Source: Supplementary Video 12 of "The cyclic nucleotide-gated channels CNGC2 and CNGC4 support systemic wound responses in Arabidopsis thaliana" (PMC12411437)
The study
The authors wound a leaf or the main root of Arabidopsis plants, wild type or mutant in single CNGC ion channel genes, and test whether distant, undamaged tissues respond, using defence gene expression and calcium imaging.

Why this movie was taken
It is a higher-magnification view of one leaf of a cngc2-1 mutant plant (labelled in the frame) whose main root was crushed with tweezers; the leaf itself was not wounded. Companion movies show wild type and cngc4-1. The plant, about 2 weeks old, expresses the calcium sensor GCaMP3 throughout (green, brighter when calcium rises; colour bar at top right). Single panel, widefield fluorescence zoom microscope, one image every 2 s; printed clock (min:s) runs from 00:00 to 04:58. Recordings began about 1 min before wounding, but whether this clip includes that period is not stated. Brightness was linearly increased for viewing. Scale bar 500 µm.

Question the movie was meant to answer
Does calcium change in an undamaged leaf of this mutant after root wounding, and if so when, where and how far across the leaf?

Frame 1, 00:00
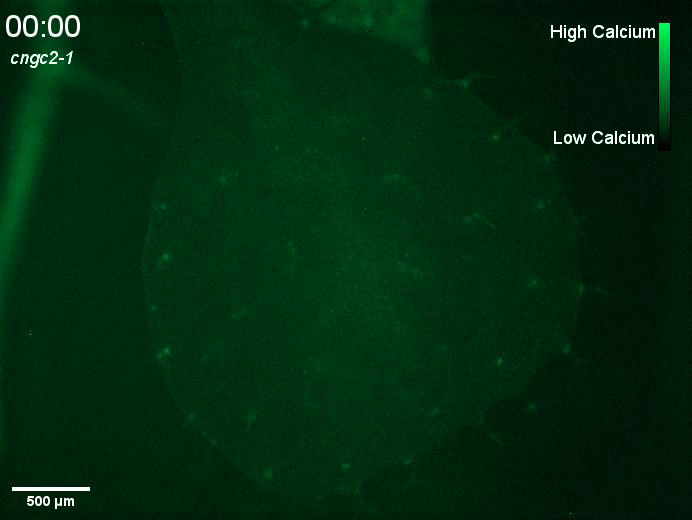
This young cngc2-1 rosette leaf appears to be at rest, with cytosolic calcium low across the blade. GCaMP3 is dim and fairly even, and no vein stands out from the surrounding mesophyll and epidermis. The brighter points and branched forms scattered over the blade and along its margin are probably trichomes, whose steady signal could reflect higher resting calcium, more sensor or autofluorescence. An out-of-focus stalk with a faint, slender side branch runs beside the blade and also looks brighter. Petioles do not branch like this, so it is probably a root bearing a lateral root. Its thickness and sensor content could explain the brightness, so one frame cannot show that its calcium is raised.

Plant cells keep cytosolic calcium near 100 nM, far below the level in the wall and vacuole, so opening channels lets calcium rush in. In wounded wild-type Arabidopsis, other work shows calcium rises spreading through the vasculature, dependent on the glutamate receptor-like channels GLR3.3 and GLR3.6 (PMC10975207), and helping to switch on jasmonate defences in distant leaves. A crushed root would have to signal through the hypocotyl and petiole, then into the leaf veins.

CNGC2 is a plasma-membrane channel subunit that is thought to pair with CNGC4 to admit calcium during immune signalling (PMC9211375). The test is whether this leaf still responds without functional CNGC2. The frame cannot tell us whether the root has been crushed yet.

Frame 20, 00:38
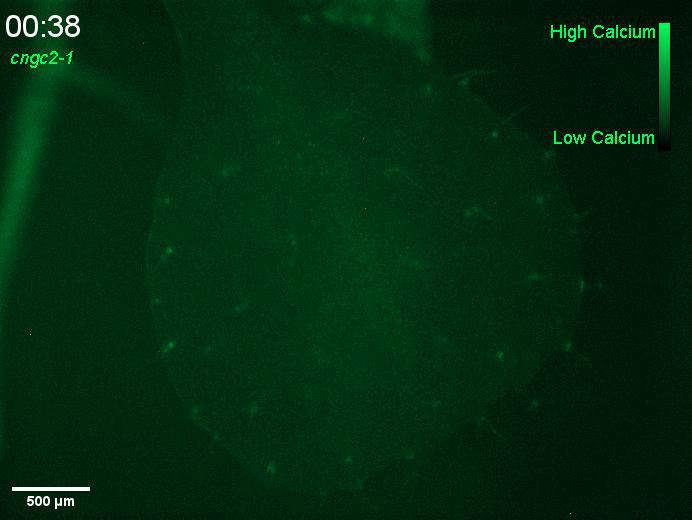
The leaf stays at its resting calcium level through these 38 seconds. GCaMP3 remains dim across the blade, and neither the midrib nor any side vein brightens, so no calcium rise has visibly entered from the petiole end or started within the blade. The faint central glow was there from the start and does not spread. The trichome-like points also hold steady, which fits a standing signal better than a response, and the neighbouring stalk shows no clear rise.

This quiet does not yet show that losing CNGC2 blocks the response. The root may not have been crushed, or its signal may still be travelling through the hypocotyl and petiole. The blade creeps steadily toward its petiole, by about 40 µm at roughly 1 µm per second, while the stalk stays in place. The leaf itself is therefore moving, probably by slow bending or a turgor change, and only a brightening that follows veins or spreads through tissue would be convincing evidence of calcium entry.

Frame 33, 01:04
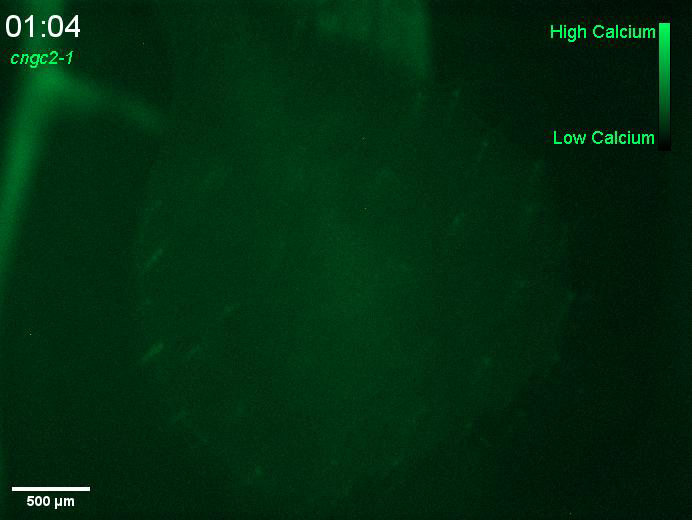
The plant has probably just been wounded: the leaf does no more than continue its slow creep until 00:58, then by 01:00 its trichome-like points smear into streaks as the whole blade moves. That jolt fits tweezers gripping the root and the stated one minute of recording before wounding, though the crush itself is out of view. If so, the earlier quiet was the pre-wound baseline and says nothing about the mutant's response.

From 01:02 to 01:04 the neighbouring stalk brightens where it meets its slender side branch, and the branch itself stands out much more. This could be the first calcium rise, probably in root tissue close to the crush, carried by channels other than CNGC2. But the plant is still moving, so a tilt or focus change could also gather more light from these thick, blurred organs. The blade itself shows no GCaMP3 rise and no vein lighting up. A calcium rise should keep building or travel after the plant settles.

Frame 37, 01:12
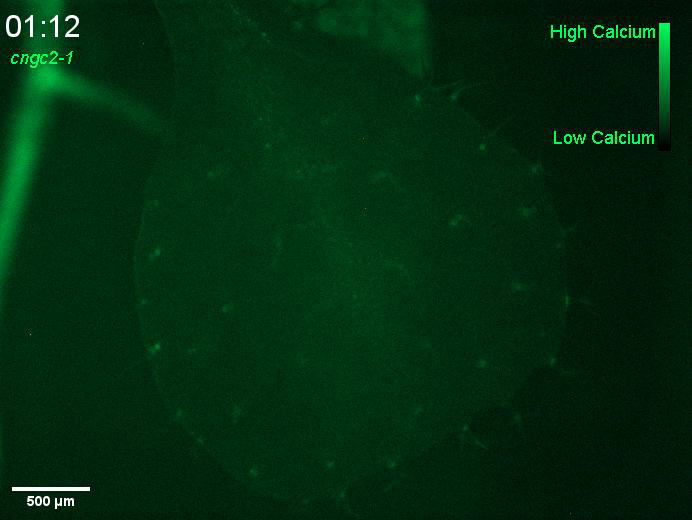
The stalk beside the leaf is now probably carrying a real calcium rise. The plant settles by 01:06, its trichomes sharp again, yet GCaMP3 keeps climbing in the stalk through 01:12. The junction with the side branch rose first and stays brightest, and the stalk beyond it brightens most from 01:10, so the rise seems to run from the junction along the stalk. The branch, by contrast, stops changing once the plant settles, so refocusing may account for its earlier step. Continued brightening with the stalk quite still weakens the tilt explanation for the stalk itself.

Cells in this probable root may admit calcium through channels other than CNGC2, such as glutamate receptor-like channels, or release it from stores.

The first signal is also just arriving in the leaf. At 01:12 a very faint, beaded GCaMP3 rise follows the vascular strand in the petiole and basal midrib, about 12 s after the jolt, while tissue away from the veins does not change. No side vein stands out yet.

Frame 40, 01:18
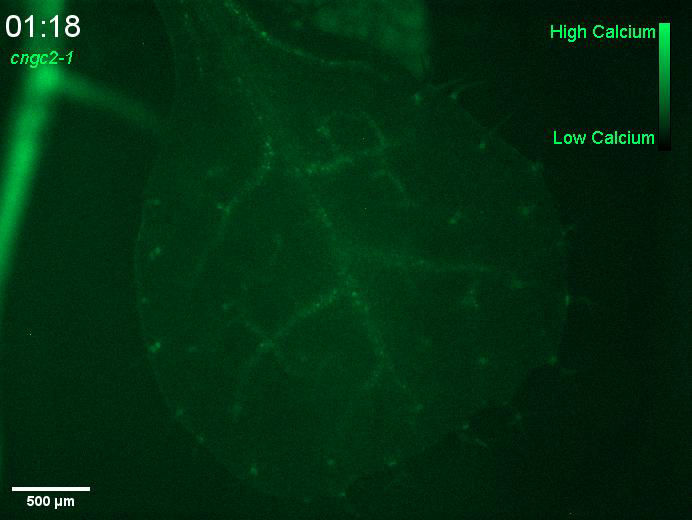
The wound signal has now entered this unwounded leaf's blade and is raising calcium along its veins, so at least this part of the response survives in cngc2-1. By 01:14 GCaMP3 brightens faintly along the midrib and the bases of the first side veins. By 01:16 the midrib is marked toward the tip, and by 01:18 the signal extends along the side veins toward the margin and into some loops. A vein running along the basal margin on the side away from the stalk also lights as a string of beads. The visible front advances at a few tenths of a millimetre per second, within the 0.1 to 0.5 mm per second reported for vascular calcium waves in wounded Arabidopsis (PMC9586480), while steady, sharp trichomes argue against refocusing.

The beaded signal suggests that individual cells in or around the veins respond unevenly, while tissue between veins stays low. Chemicals such as glutamate carried in the xylem, pressure changes or electrical signals could open other channels there, probably including glutamate receptor-like channels. The neighbouring stalk also keeps brightening. Whether calcium spreads beyond the veins, or matches wild type in strength, remains open.

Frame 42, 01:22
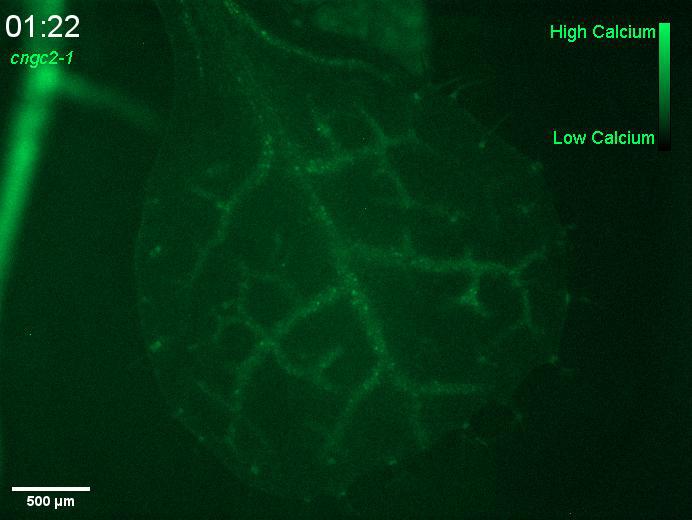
The calcium response is filling the leaf's finer vein network, reaching close to the margin and tip within four seconds, so cngc2-1 can carry it across most of the blade. GCaMP3 strengthens first along the midrib and side veins already marked. By 01:22 it also extends into loops, short blind-ending branches and veins toward the tip, with the front still moving at a few tenths of a millimetre per second or slightly less.

The lit bands are broader and still beaded, suggesting that more cells beside the conducting tubes, perhaps vascular parenchyma or bundle sheath, are raising calcium, though widefield blur adds width. The tissue enclosed by the veins stays low. This pattern suits a stimulus delivered along the xylem and sensed locally, but pressure or electrical signals remain possible. One patch I may have taken for a trichome now brightens at the end of a lit veinlet, so it probably includes vein-associated cells. The neighbouring stalk has levelled off.

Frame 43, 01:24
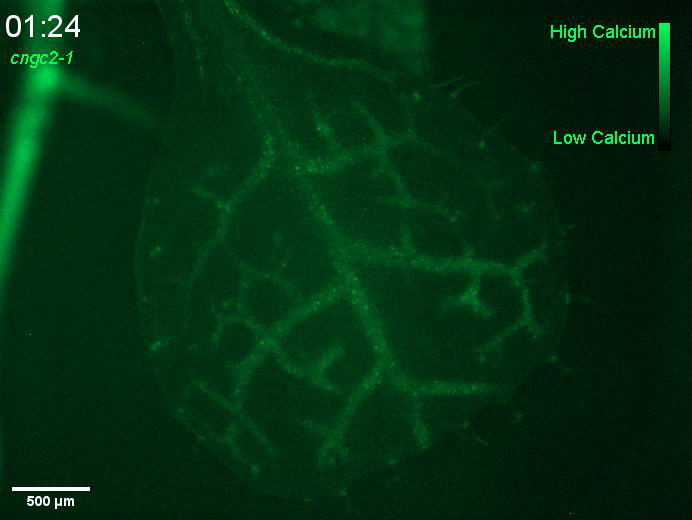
The calcium response is now reaching the outer ends of the vein network while still strengthening behind the front. In these two seconds GCaMP3 brightens in veins near the tip and margin, and blind-ending veinlets that were faint at 01:22 become distinct. One veinlet lights up from a loop near the margin back toward the midrib, over roughly 0.3 to 0.4 mm. That inward path shows the signal following vein connections rather than spreading outward through the mesophyll, at about the speed seen earlier, although cells along it could also be crossing the detection threshold almost together.

The lit bands look more continuous, so cells between the early bright points are probably joining in, perhaps bundle sheath or vascular parenchyma. Tissue enclosed by the veins remains low, so any wound cue leaving the xylem has not yet caused a visible rise there. The neighbouring stalk stays bright but level, so this leaf's response is still building after the stalk's has stopped climbing.

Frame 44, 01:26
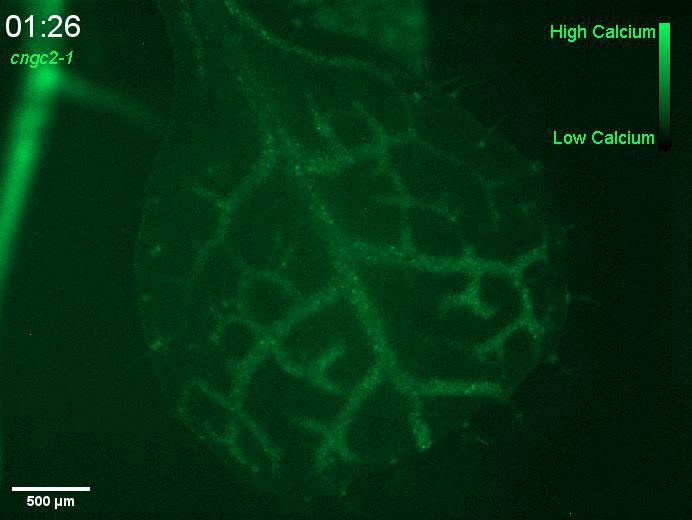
The response is still spreading into new vein while it intensifies around the veins already lit. Between 01:24 and 01:26, calcium takes in almost as much new tissue as in each of the preceding intervals, mainly along the endings near the tip, the outer margin and the vein that loops along the margin away from the stalk. Over the same 2 s, GCaMP3 becomes stronger and more even along the outer side veins, the blind-ending veinlets and the branches near the tip. The inward-running veinlet noted earlier mainly brightens and broadens along its existing path.

The lit bands look wider and less beaded, so neighbouring cells are probably joining the first responders, perhaps bundle sheath cells taking up a cue leaking from the xylem. Stronger signal blurred by widefield optics could also add apparent width. The short vein near the tip is brightest at its club-shaped end, which might reflect solute collecting where the xylem terminates, or simply more cells there.

Tissue between the veins stays low, and the basal midrib strengthens less than the outer veins. In cngc2-1, the visible rise is so far broad in reach but restricted to veins.

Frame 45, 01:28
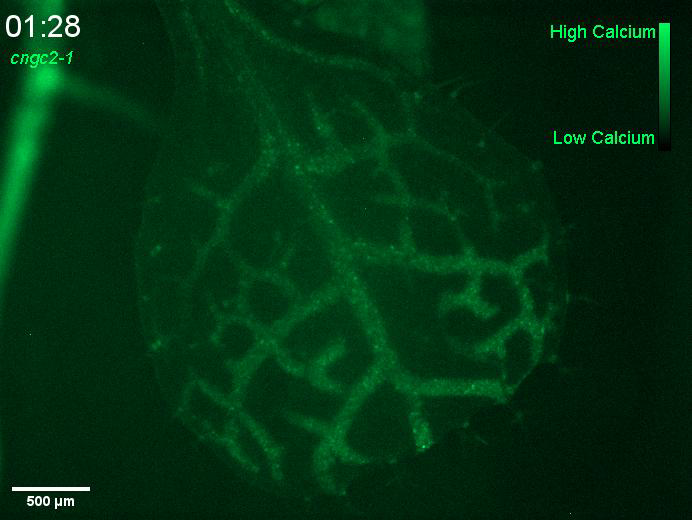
The calcium response is now entering the last fine connections near the tip-side margin, joining vein branches that had lit separately. By 01:28, GCaMP3 marks a narrow strand along the margin, between the outer loop and the end of the distal side vein. A second thin strand drops from the inward-running veinlet toward the same vein end, closing a small loop. New tissue is being recruited a little more slowly than 2 s earlier, and most of it now lies toward the tip.

These strands span roughly 0.2 to 0.4 mm and appear within one 2 s interval, so the signal may have entered from both ends. They probably show later because they contain fewer responding cells, or because the cue arrives there last.

The distal side vein and the club-shaped ending also brighten and fill out, while the enclosed mesophyll stays low. The neighbouring stalk's junction holds level, but the stalk beyond it has begun to dim slightly. Calcium entry or release without functional CNGC2 is thus still gaining strength at the vein ends.

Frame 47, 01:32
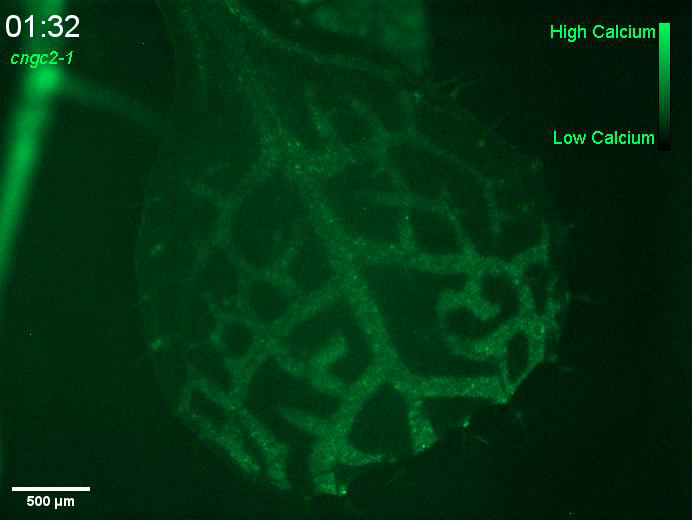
The calcium rise is now spreading sideways from the veins near the tip, while the first side veins near the leaf base begin to decline. Between 01:28 and 01:32 the distal side vein and the club-shaped ending widen, the latter into a wedge against the margin. The distal side vein's lit band gains about 20 µm in 4 s, roughly 10 µm on each side, far slower than travel along the veins. That fits a cue leaking from the xylem or passing cell to cell into bundle sheath and perhaps nearby mesophyll. Brighter blur is unlikely to explain it, because the vein's core has already stopped brightening.

The inward-running veinlet also curls round to meet a neighbouring blind ending, completing an arc whose gap was only faintly lit at 01:30. Points on the tip margin that were faintly visible before wounding brighten several-fold, possibly cells at a trichome base or a water pore.

The side veins nearest the petiole dim, so cells that responded first may already be pumping calcium out. The midrib does not follow them: its middle part holds level, and near the petiole it is still slowly brightening and becoming more diffuse. The signal averaged over the vein network peaks at about 01:30. The larger areoles, the tissue islands enclosed by veins, remain low in this cngc2-1 leaf.

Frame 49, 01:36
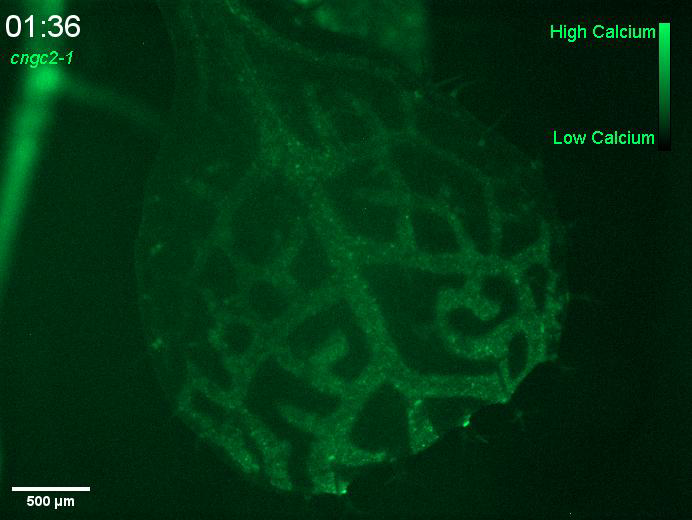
The response is passing its peak in the vein network and giving way to slower sideways spread. From 01:32 to 01:36, GCaMP3 dims in the basal and middle side veins and now in the distal side vein, yet the lit bands become wider and softer-edged, narrowing the dark areoles slightly. The distal side vein's band widens from about 120 to 135 µm while its signal weakens, which blur from a brighter vein cannot produce. Its core is now slightly dimmer than its edges. Cells near the vein core are probably clearing calcium with pumps and exchangers as flanking bundle sheath or mesophyll cells begin their own rise, perhaps to a cue leaking from the xylem.

Among the side veins the fall roughly follows the order of arrival, while the wedge and veins near the tip stay brightest. The midrib departs from that order, because it dims only a little along its length and near the petiole it is still gaining signal. Several short blind endings are also still rising. The point on the tip margin keeps strengthening, and another brightens where the wedge narrows toward the midrib. These may be a few strongly responding cells, but their identity is unclear. Most areole interiors remain low in cngc2-1.

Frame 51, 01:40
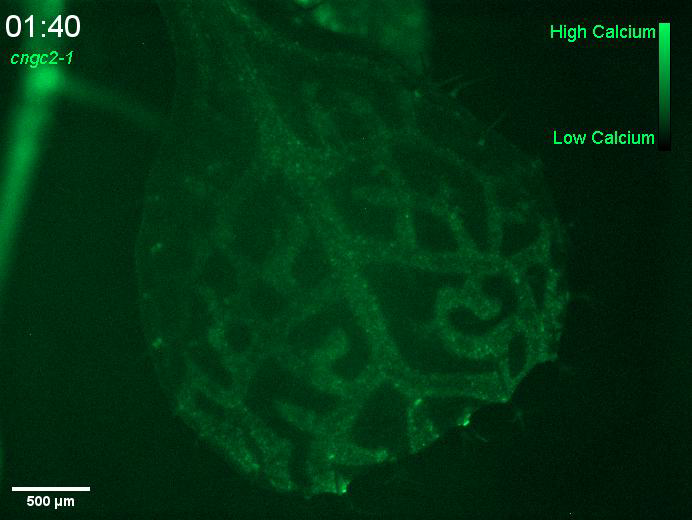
The vein response is now in recovery across much of the leaf, with calcium falling faster than it spreads. From 01:36 to 01:40, GCaMP3 dims steadily in the side veins, the outer half of the midrib and the hooked veinlet. Near the petiole and in the side of the blade facing the stalk, side veins are fading toward the level of the tissue around them. The network near the tip keeps the most contrast, consistent with its later start. The midrib where it enters the blade does not join the fall, and some short blind endings are still gaining signal, so the response is not synchronous even within the leaf.

The distal side vein has a clearly dimmer centre between brighter flanks. This supports the idea that cells nearest the xylem are clearing calcium, probably through pumps and exchangers, while the flanking cells remain raised. Its outer edges no longer advance, and the large areoles stay low with fairly stable borders, so sideways spread from the main veins has nearly stalled.

A few points at the tip margin stay bright while the wedge beside them fades, so those cells probably have a longer rise. The stalk beyond its junction has lost about half of its rise since 01:20, but the junction remains bright, so recovery is uneven along that organ too.

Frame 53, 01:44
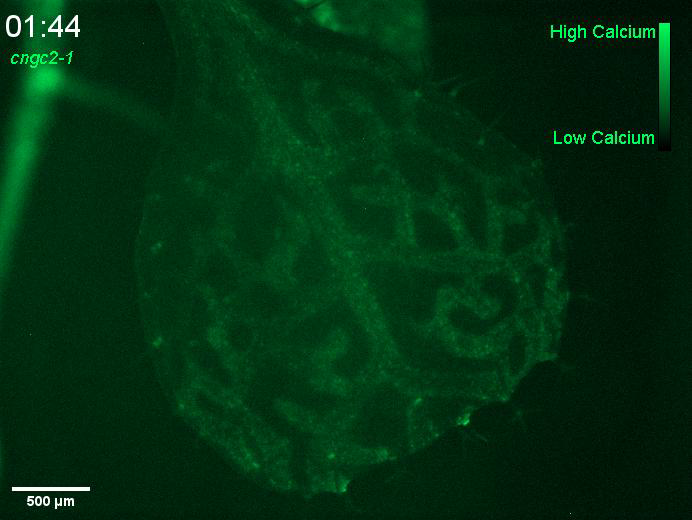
Calcium recovery is now overtaking the late-responding tip, so most of the response in this cngc2-1 leaf is a transient rather than a lasting rise. Between 01:40 and 01:44, GCaMP3 keeps falling in the hooked veinlet and the outer veins. The distal side vein fades most, leaving little more than faint flanks around a dim core. That strengthens the case for earlier clearance close to the xylem, probably as channels close and pumps and exchangers return calcium to the wall, vacuole and ER.

The wedge at the tip is emptying too, with a thin rim and a few points outlasting its interior. Even the brightest marginal point weakens slightly, so part of its signal was probably a real, longer rise on top of a standing one.

A minority of cells run the other way. GCaMP3 is still rising in a blocky vein ending and a short veinlet between the midrib and the outer margin, and in a patch beside the midrib on the stalk-facing side. The cue may reach these endings late or linger there. Elsewhere areole borders do not visibly advance, so lateral spread seems to have ended with much of the intervening mesophyll unrecruited. The neighbouring stalk's junction remains bright, while the stalk beyond it continues to dim.

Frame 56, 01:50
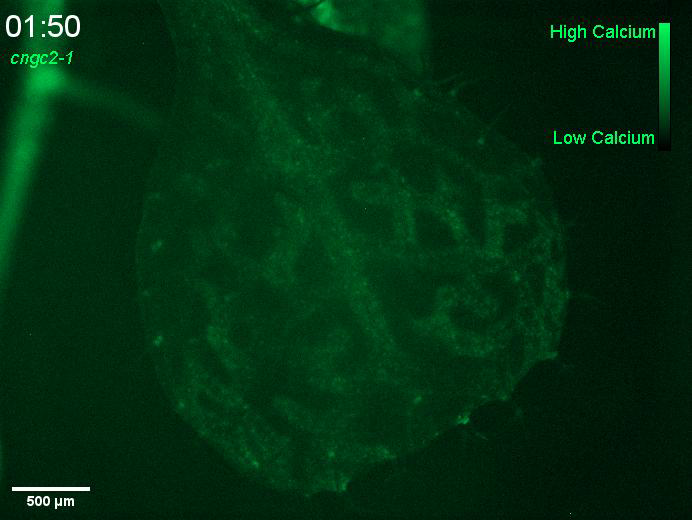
Calcium clearance continues through most of the vein network, but a few vein endings are still approaching their peak. Between 01:44 and 01:50, GCaMP3 in the larger side veins crossing from the midrib toward the margin falls almost to the level of the surrounding tissue, and the hooked veinlet loses about a quarter of its remaining signal. The middle of the midrib fades more slowly, and its basal part holds steady. The blocky vein ending, the short veinlet near it and the patch beside the midrib on the stalk-facing side even gain a little signal. Recovery therefore does not simply follow arrival order along the main veins. Cells at these endings may respond late because the xylem cue moves slowly or collects there, or because more bundle sheath and mesophyll cells joined in.

The wedge at the tip and its marginal points weaken further, and no second wave enters from the petiole. Most areoles lose their outlines because the veins fade, not because calcium invades them.

The neighbouring stalk's junction keeps its bright level, and its side branch shows no clear change. The stalk beyond the junction has lost more than half of its rise and is now nearly level.

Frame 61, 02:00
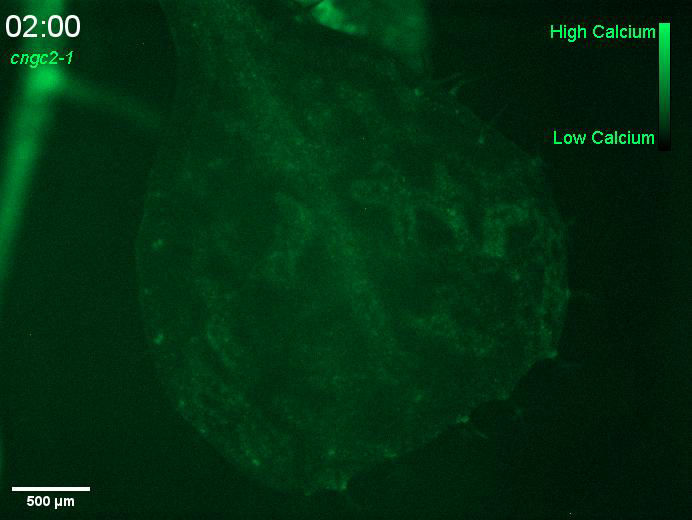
Calcium across most of this cngc2-1 leaf is settling back toward rest, about 45 s after the first veins lit, so recovery is taking longer than the roughly 15 s rise. By 02:00 the signal averaged over the vein network is down to about a quarter of its 01:30 peak. The curved part of the hooked veinlet almost disappears, leaving its stem as a faint patch. The blocky vein ending, the short veinlet beside it and the patch beside the midrib are at their own peak only now, some 30 s after the network's. These cells are late responders rather than just slow to recover, perhaps because the wound cue reaches vein endings late or builds up there. The midrib's soft band is still well above its brightness before wounding, so it is mostly remaining calcium rather than the faint central glow seen at the start.

One short veinlet shows two parallel lines flanking a dim core, which again suggests that cells beside the xylem outlast those at the vein centre. No new front enters, and most areoles remain unrecruited.

The neighbouring stalk's junction is still as bright as before, while the stalk beyond it sits at a lower plateau. That junction has a longer calcium response than most leaf veins, although its blur prevents a closer comparison.

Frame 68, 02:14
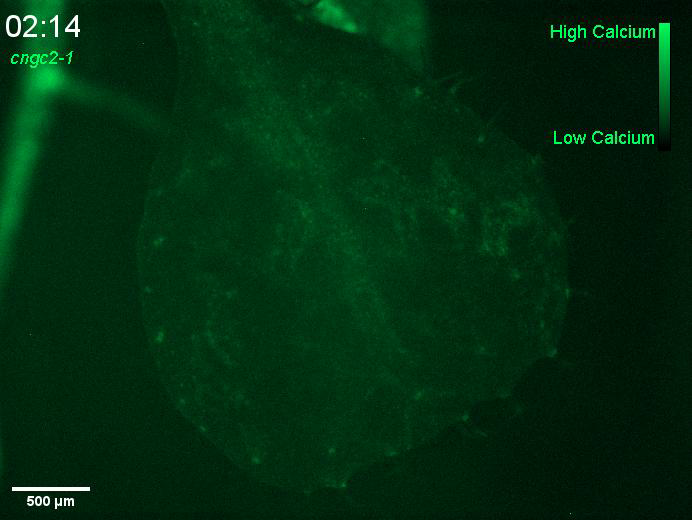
Calcium in the vein network is returning to rest unevenly, with only scattered late cells still raised about a minute after the first veins lit. The faint patch between the midrib and outer margin, probably what was left of the hooked veinlet's stem, sinks into the surrounding tissue by about 02:08. The blocky vein ending outlasts it but hollows out into two speckled lines on either side of a dimmer core, much as the distal side vein did at 01:40. Its central cells are therefore probably clearing calcium before their flanks, perhaps because cells farther from the xylem joined later. The patch beside the midrib on the stalk-facing side also breaks up and fades.

The midrib's soft band is falling only slowly and is still above its pre-wound brightness, so its cells clear calcium later than the side veins. The trichome-like points on the stalk-facing margin barely change, which fits a standing signal. A thin line is just becoming visible along the edge of the emptied wedge near the tip, too faint so far to call a response. No new front enters from the petiole.

The neighbouring stalk's junction remains bright, and the stalk beyond it stays at its lower plateau. The side branch shows no clear change.

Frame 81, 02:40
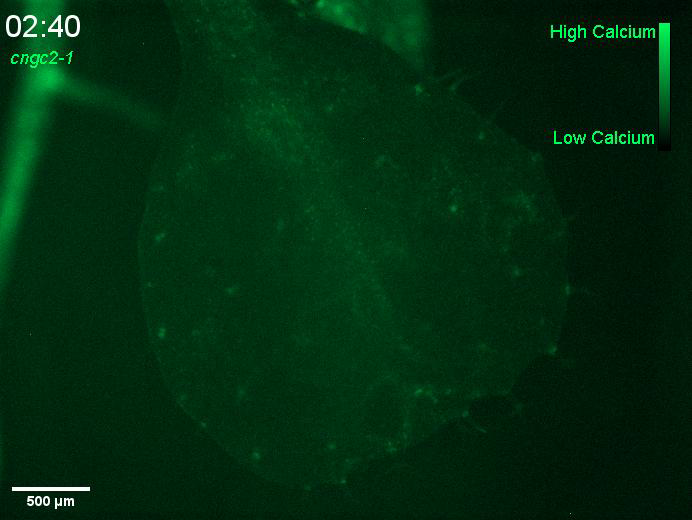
Calcium is rising again in two small areas while the rest of the network finishes recovering. The blocky vein ending and the speckled cells near the outer margin fade, leaving only faint traces by 02:40. Near the tip-side margin, however, GCaMP3 strengthens along a short vein at the edge of the emptied wedge, and by 02:36 to 02:40 it stands out as a beaded, bent strand. The tissue on either side does not brighten. From about 02:16 the midrib where it joins the petiole also turns upward and becomes more speckled. By 02:40 this patch is slightly brighter than it was during the first wave, while the midrib just beyond it does not rise.

Both rises build over 20 s or more, and no front visibly links the two areas. That argues against a repeat of the first wave. More likely, cells in or around these veins are responding locally to lingering or newly arriving wound cue, after partly recovering their sensitivity. A slight tilt could sharpen speckles, but would less easily raise the average brightness of the basal patch or brighten the tip-side strand alone.

The stalk junction dims a little, probably the start of its recovery, while the stalk beyond it holds its plateau.

